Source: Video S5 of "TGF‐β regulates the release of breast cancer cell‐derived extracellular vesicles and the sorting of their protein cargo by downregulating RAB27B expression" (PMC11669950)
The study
The authors treat cultured human breast cancer cells, mainly MDA-MB-231, with TGF-β or deplete the small GTPase RAB27B, and examine vesicle release, vesicle protein content and the multivesicular bodies (MVBs) from which exosomes originate.

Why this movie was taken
It is one of three movies (S3–S5) of mScarlet-CD63 in vehicle-treated, TGF-β-treated and RAB27B shRNA knockdown cells. The caption gives only the number; from the order in the text this is probably the RAB27B knockdown, most likely MDA-MB-231, but neither is printed. Red is mScarlet on CD63, used by the authors to track MVBs. Live TIRF microscopy with a 100x lens and shallow inclined (HILO) illumination, at 37°C. Single panel, 300 frames; the methods state live imaging at 5 Hz (0.2 s per frame, if every frame is kept). No clock or scale bar.

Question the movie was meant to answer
How do CD63-labelled compartments move in this cell, and how fast, for comparison with the other two conditions?

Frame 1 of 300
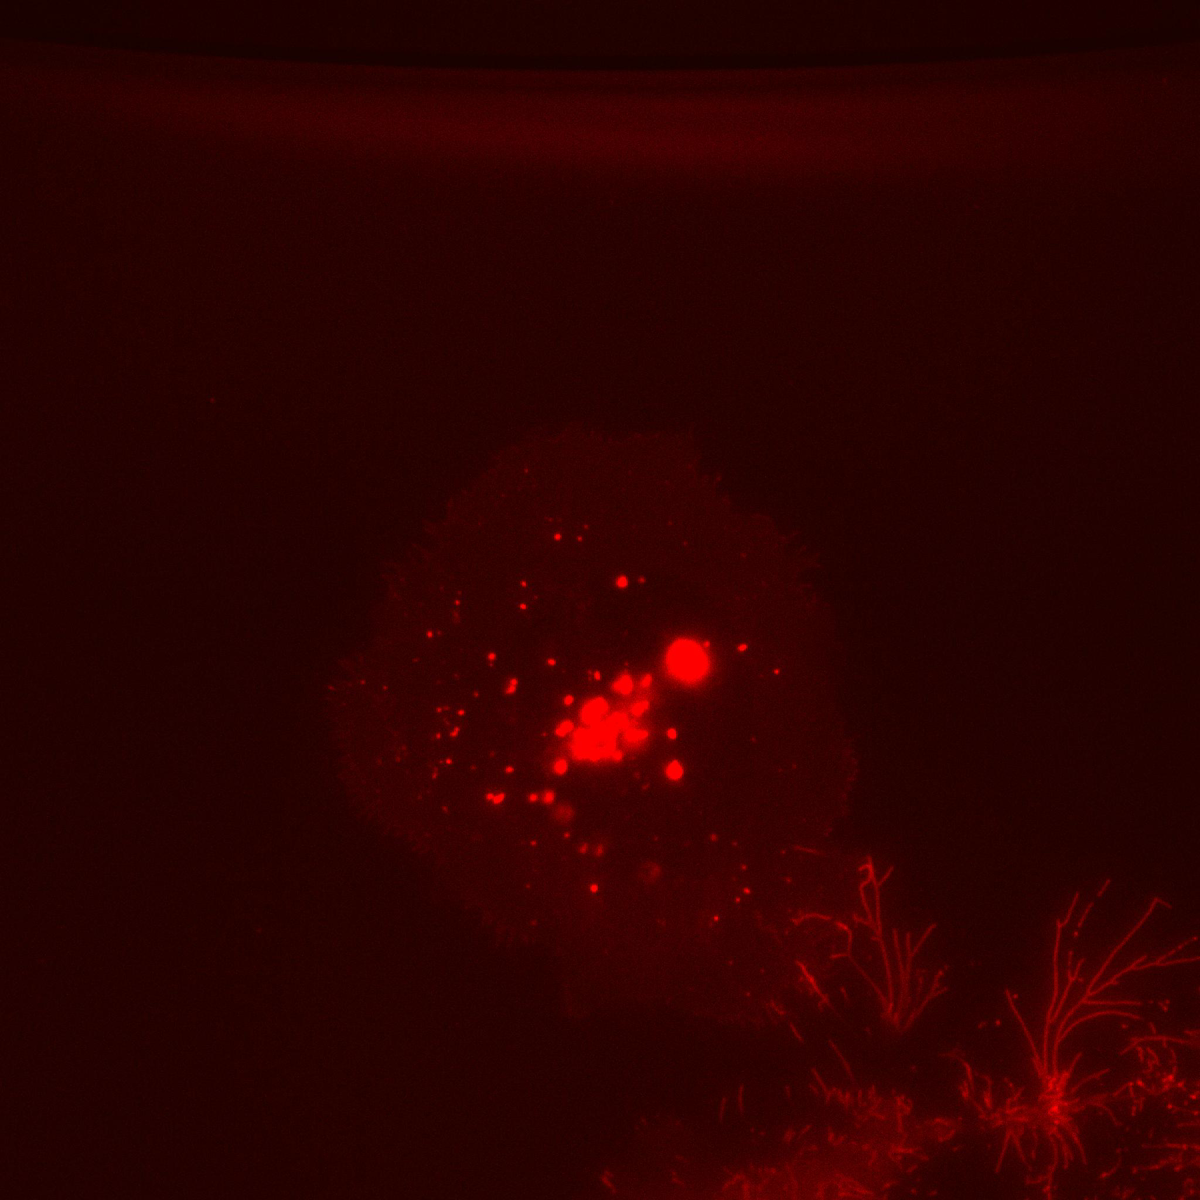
The cell keeps most of its CD63-bearing compartments in a crowded central cluster, with smaller ones scattered outward, a common layout for late endosomes. CD63 is a tetraspanin of MVBs and lysosomes, so the mScarlet signal marks both and cannot tell an exosome-producing MVB from a degradative one. In other cells, dynein draws these organelles along microtubules toward the cell centre and kinesins carry them outward. RAB27A is assigned to MVB docking and fusion at the plasma membrane, while RAB27B's step is less settled: it may link MVBs to an outward motor (PMC6456494) or supply them with membrane from the trans-Golgi network (PMC6080553). RAB27B loss has been reported elsewhere to gather MVBs near the nucleus. If this is the knockdown cell, the movie tests how its compartments move without normal RAB27B levels; the cluster alone does not show an effect.

Beside the cluster sits one very large, round compartment, perhaps a swollen endolysosome or several packed MVBs; saturation hides which. Small puncta are more numerous on one flank, and a few blurred bodies probably lie deeper than the focal plane. The cell is well spread: faint CD63 across its surface outlines a broad sheet with a finely spiky margin. Next to it, branching CD63-positive threads are probably retraction fibres or thin protrusions of a neighbour. Motion cannot be judged from one frame.

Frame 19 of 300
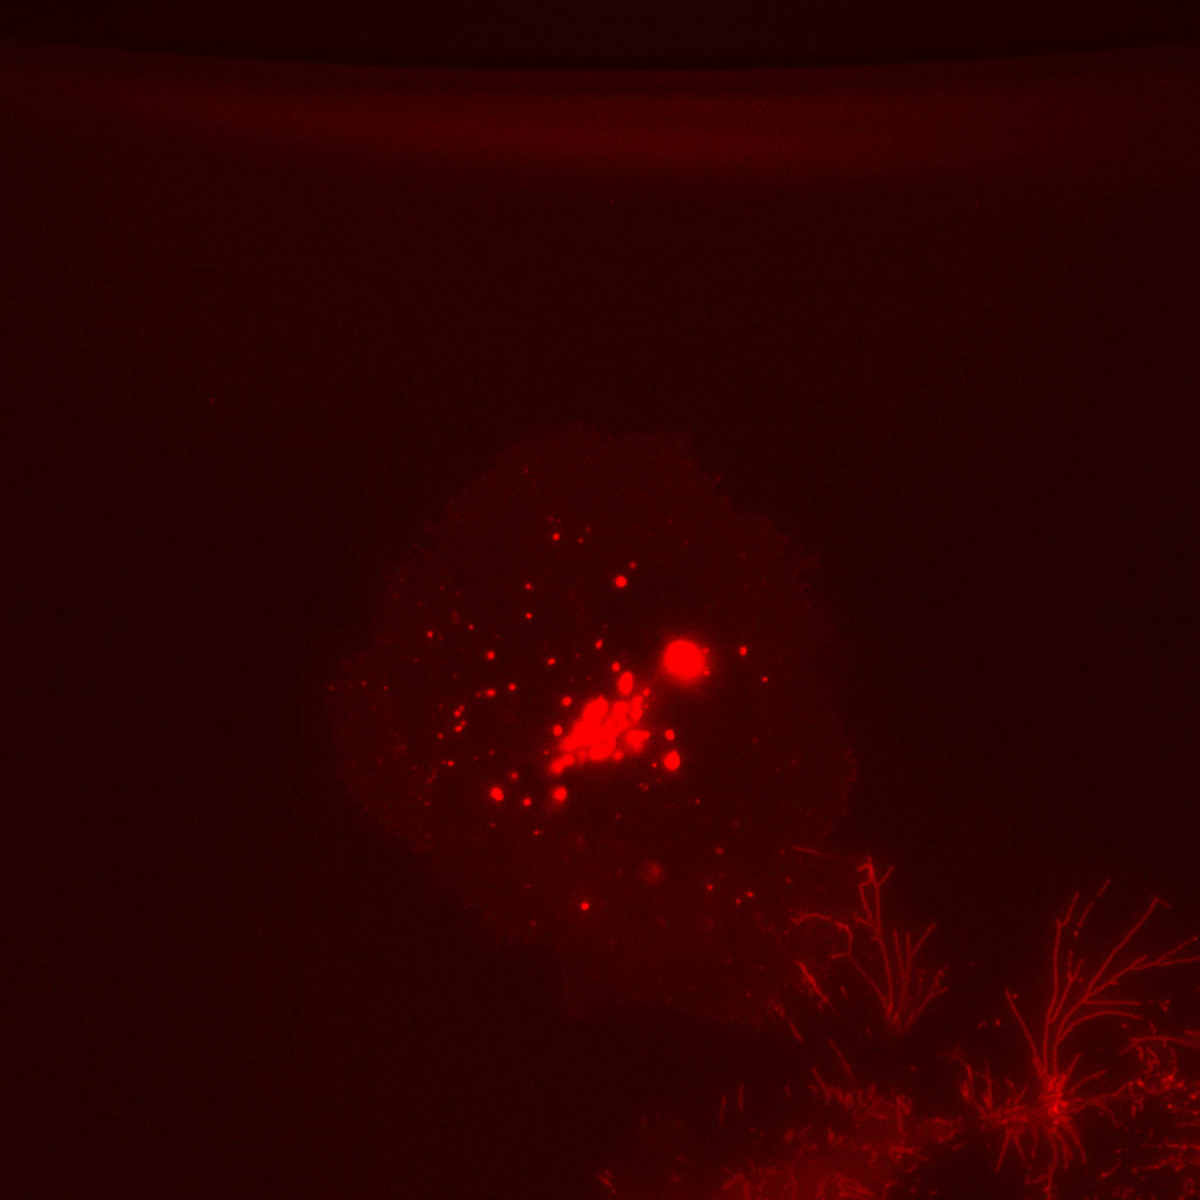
The cell's CD63 compartments are in active traffic in both directions, but each moves on its own and most stay local. Over about 3.6 s, if every frame was kept, a small compartment beside the cluster moves outward by about two-thirds of the giant compartment's diameter, and a punctum on the far side of the cluster jumps outward in roughly the first 0.6 s and then almost stops. Nearer the margin, another punctum runs inward by about one giant-compartment diameter in some 2 s, then rests. These run-and-pause movements fit motor transport along microtubules, probably kinesin outward and dynein inward, though neither is labelled. Without a scale bar, speeds cannot be given in µm/s.

The central cluster shuffles internally, and a neighbouring compartment comes to abut its edge, while the giant body barely shifts, as expected for a bulky organelle in crowded cytoplasm. Two compartments on the cluster's flank alternate between a doublet and a single blob, so they are probably tethered or overlapping rather than fused. A few puncta blur and fade without a burst or spreading halo, more likely leaving focus than fusing with the plasma membrane. The cell margin and neighbouring threads hold still, so these displacements are intracellular, not stage drift.

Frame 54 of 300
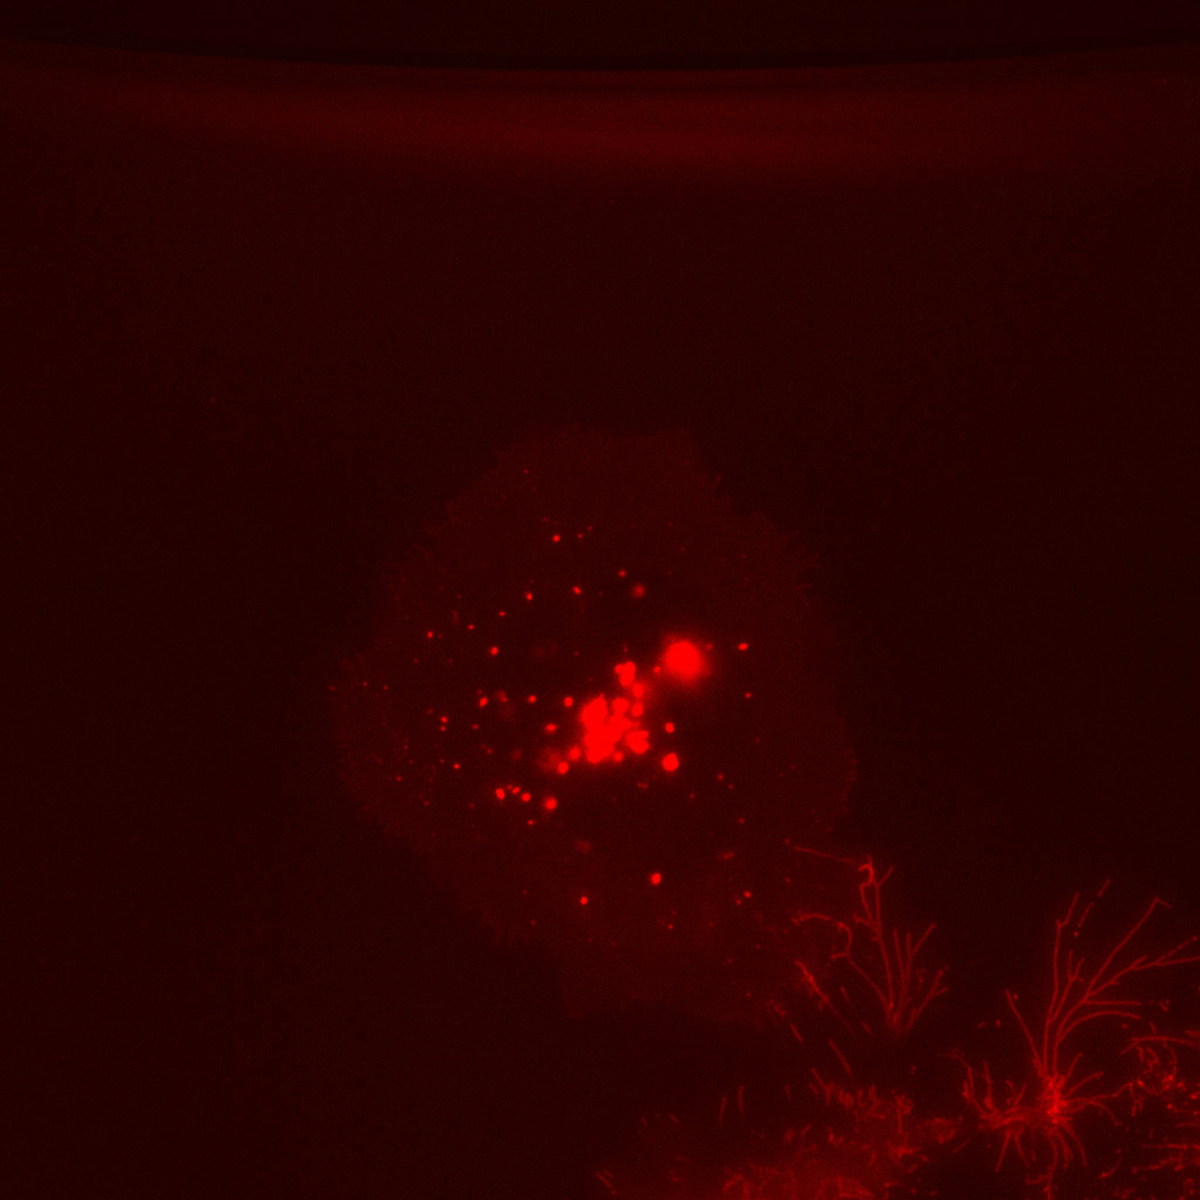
The cell's CD63 compartments move vertically as well as sideways. Over this roughly 7 s, one hazy body well away from the cluster stays nearly in place, then sharpens into a compact compartment in about the last second. This supports the earlier reading that it lay outside the focal plane. In the same second, a bright compartment on the opposite side of the cluster shifts and blurs, leaving its small companion behind in focus. These opposite changes, with a steady cell margin, argue against focus drift. Approach to the lower membrane is possible for the first, but docking is not shown, and flat tracks would underestimate such movements.

The cluster's edge loosens: a nearby compartment resolves into a pair for several seconds, then only one remains sharp, so overlap or tethering is likelier than fission. Others now partly bridge the gap to the giant body, which stays put. Most puncta make short, independent moves, probably alternating motor pulls and tethering. An exception is the small compartment that had begun to leave the cluster: it continues outward in steps by more than one giant-body diameter, a sustained run that probably needs a motor. No fusion-like burst is evident.

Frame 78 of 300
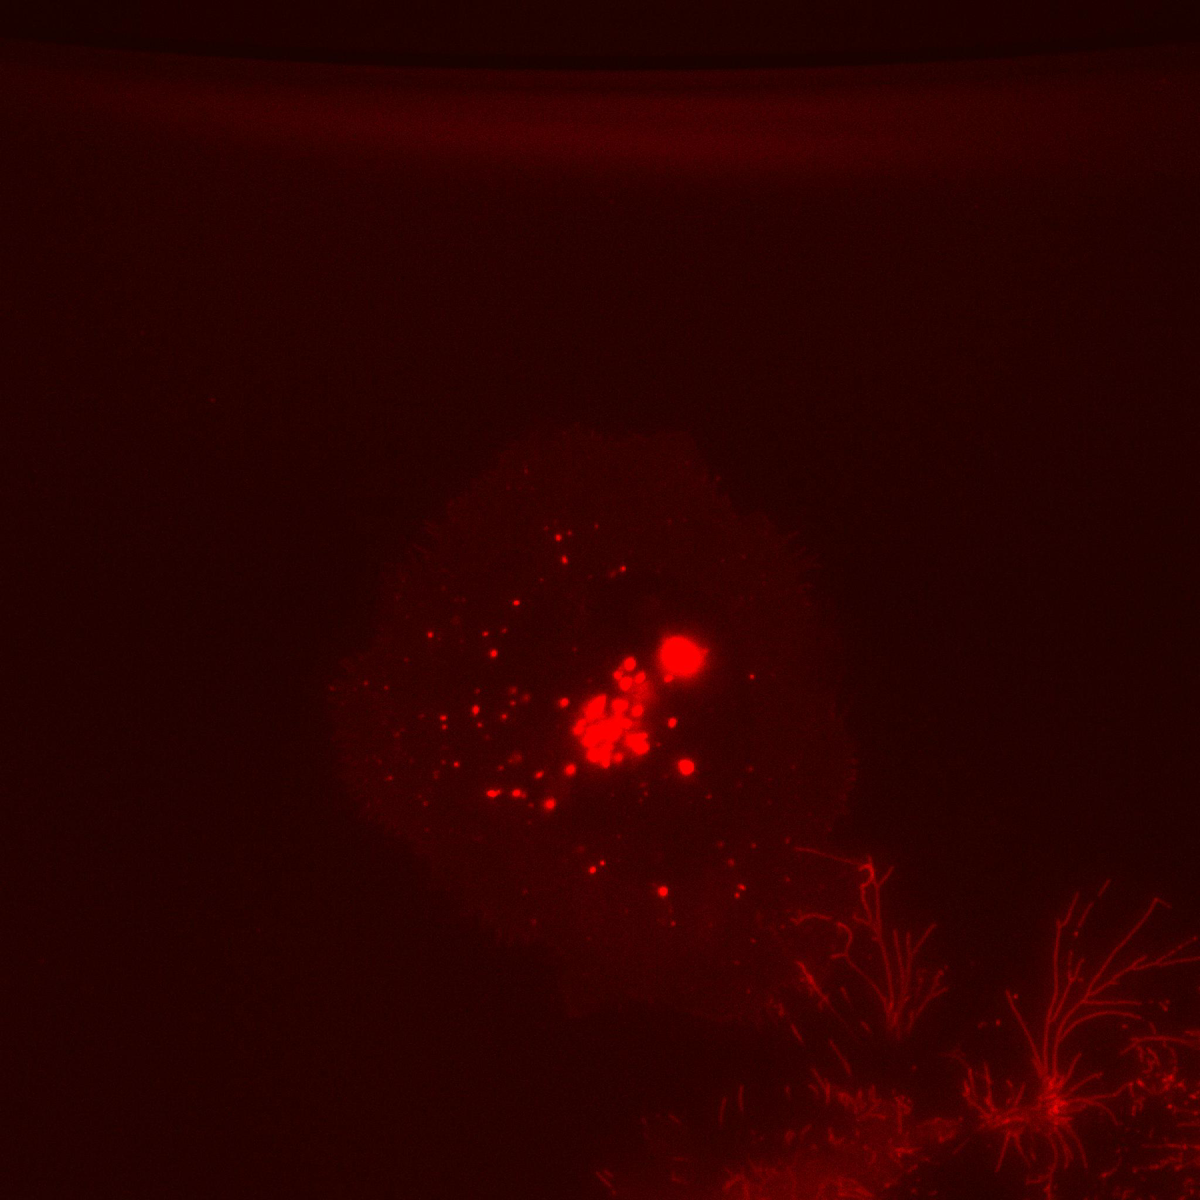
The cell's CD63 compartments keep moving independently in three dimensions. Over about 4.8 s, one compartment beside the cluster blurs, nearly disappears, then sharpens again almost where it began. A fused organelle could not return intact, so this fade was probably an excursion out of focus, and fading alone is poor evidence for exosome release. A hazy body farther out does the reverse: it sharpens, stays crisp for a little over a second, then broadens back to haze in the same place within about 0.6 s. That fade mirrors its arrival, so it too probably left focus, although fusion is not strictly excluded.

Traffic runs both ways. A punctum far from the cluster moves inward for about 1.6 s, then pauses beside a smaller one, while a nearby larger compartment creeps outward. Another large one edges away from the cluster. Opposed directions in one region argue against bulk flow and fit dynein- and kinesin-driven transport. A small punctum also appears to reach the giant body's edge and stay, showing contact but not fusion. The giant body and cluster look crisper, possibly from a slight focus change.

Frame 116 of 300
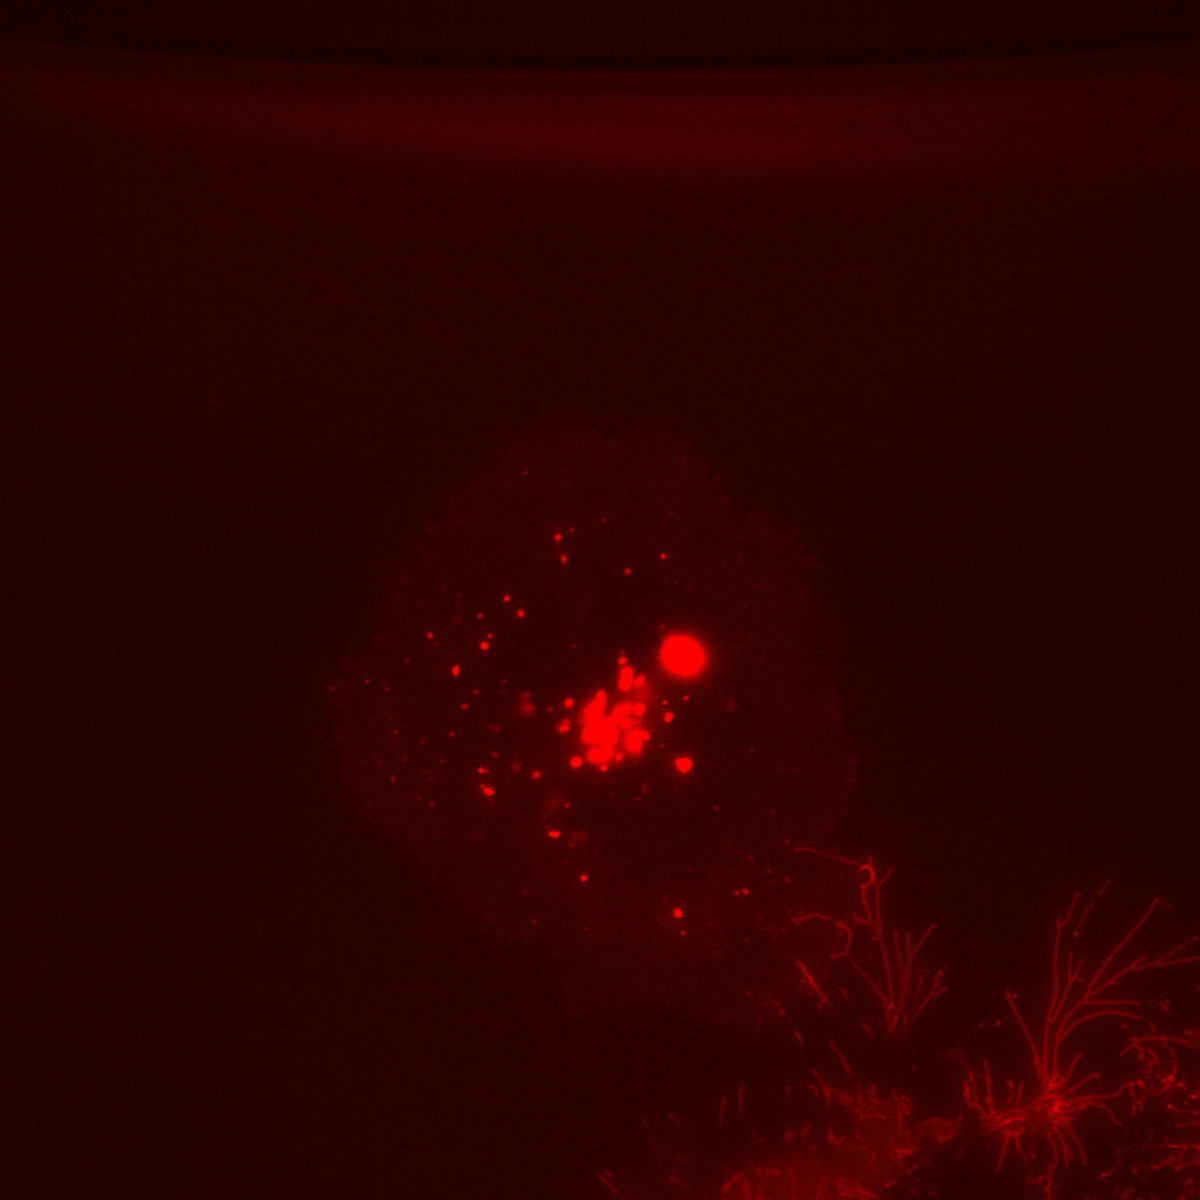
The cell keeps its CD63 traffic stepwise, with vertical exchange as prominent as sideways travel. Below the cluster, a hazy body appears within about 1.2 s, snaps into a sharp compartment in under half a second more, then creeps toward the puncta-rich flank. This is probably a deeper organelle entering the illuminated layer. Nearby, a bright compartment stays almost still for about 7 s, apart from one blur of less than half a second from which it returns unchanged. It then gives way to haze in the last 0.6 s; the earlier recovery makes leaving focus likelier than fusing, though it does not exclude fusion.

On the puncta-rich flank, one compartment moves outward by nearly one giant-body diameter in two steps, then rests. Farther out, the large compartment that was creeping outward also makes two short outward steps with a pause between, then rests beside a small punctum. Both are consistent with intermittent motor pulling and tethering. A close pair near the opposite side separates as one partner moves away. The giant body stays put but loses its edge puncta, so the contact noted earlier did not visibly last; saturation could hide a merger.

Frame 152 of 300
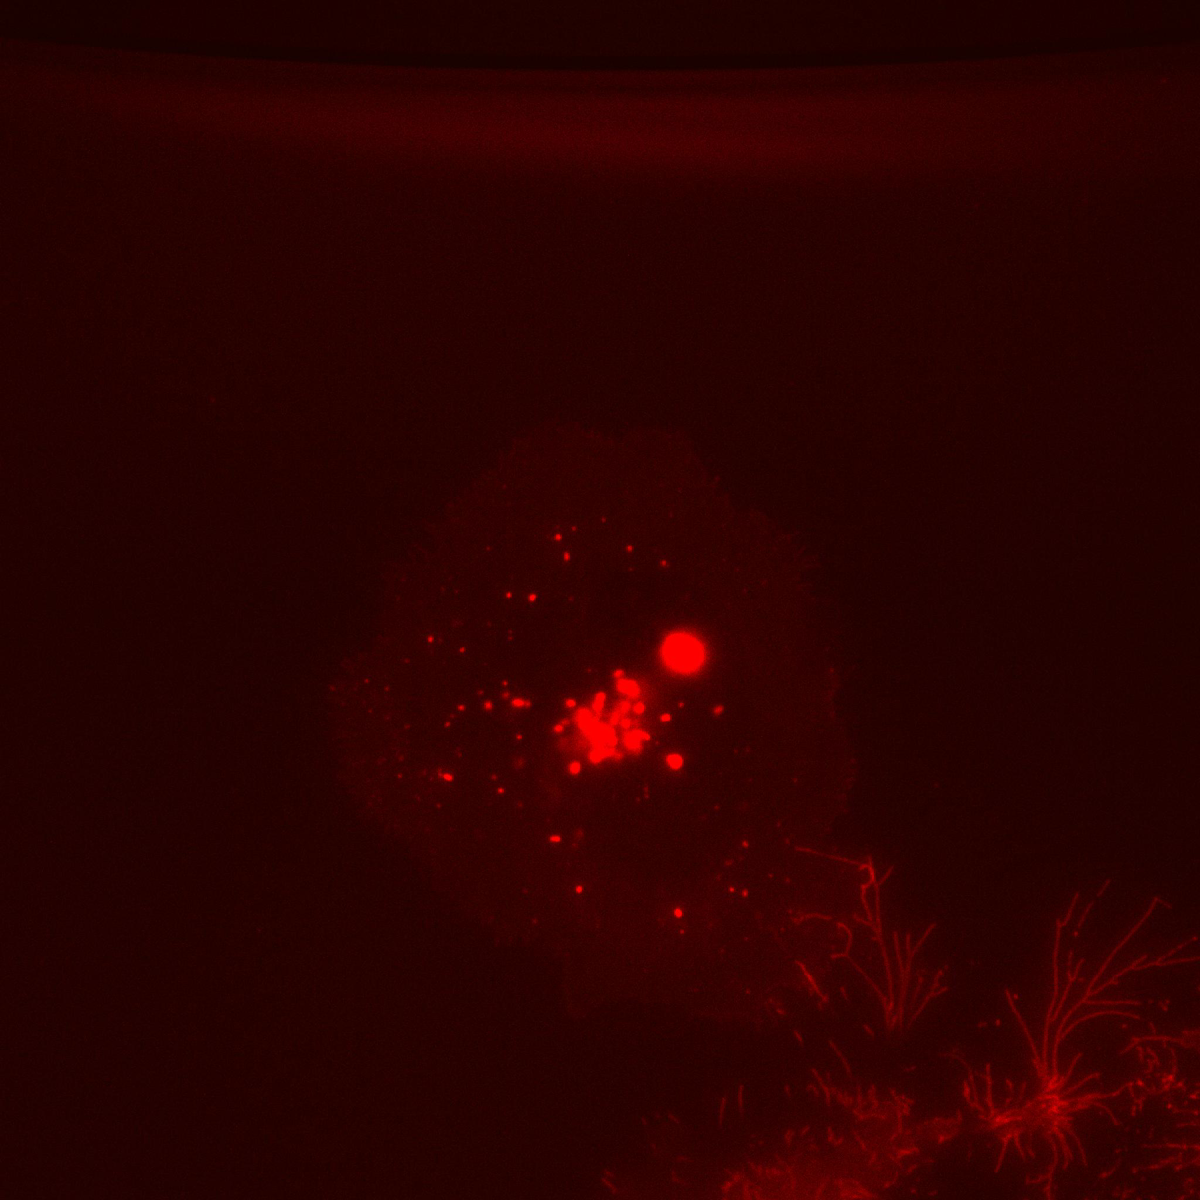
The cell runs outward and inward CD63 traffic at once on the puncta-rich flank, and one compartment there reverses. Over about 7 s, a bright compartment waits about 2 s, then moves outward in uneven steps, ending nearly one giant-body diameter closer to the margin, with its longest step in about the last second. Meanwhile, the compartment that had just run outward on this flank rests for about 1.6 s, turns and travels back inward by a similar distance. Others on the same flank also move inward, one by more than a giant-body diameter in under 3 s, and collect in a loose row beside the cluster. A reversal by one organelle, with neighbours moving both ways, strengthens the case for opposing kinesin and dynein or for switching between tracks, although crossing paths make some identities uncertain.

Hazy bodies on opposite sides of the cluster both sharpen within the first 1.2 s. A slight focus change could contribute, but a haze below the cluster fades, and another body near its edge broadens into haze without travelling. One sharpened body then travels sideways, so it is mobile rather than docked. The far-out compartment and its small companion stay put, probably tethered, as does the giant body. No fusion-like burst is visible.

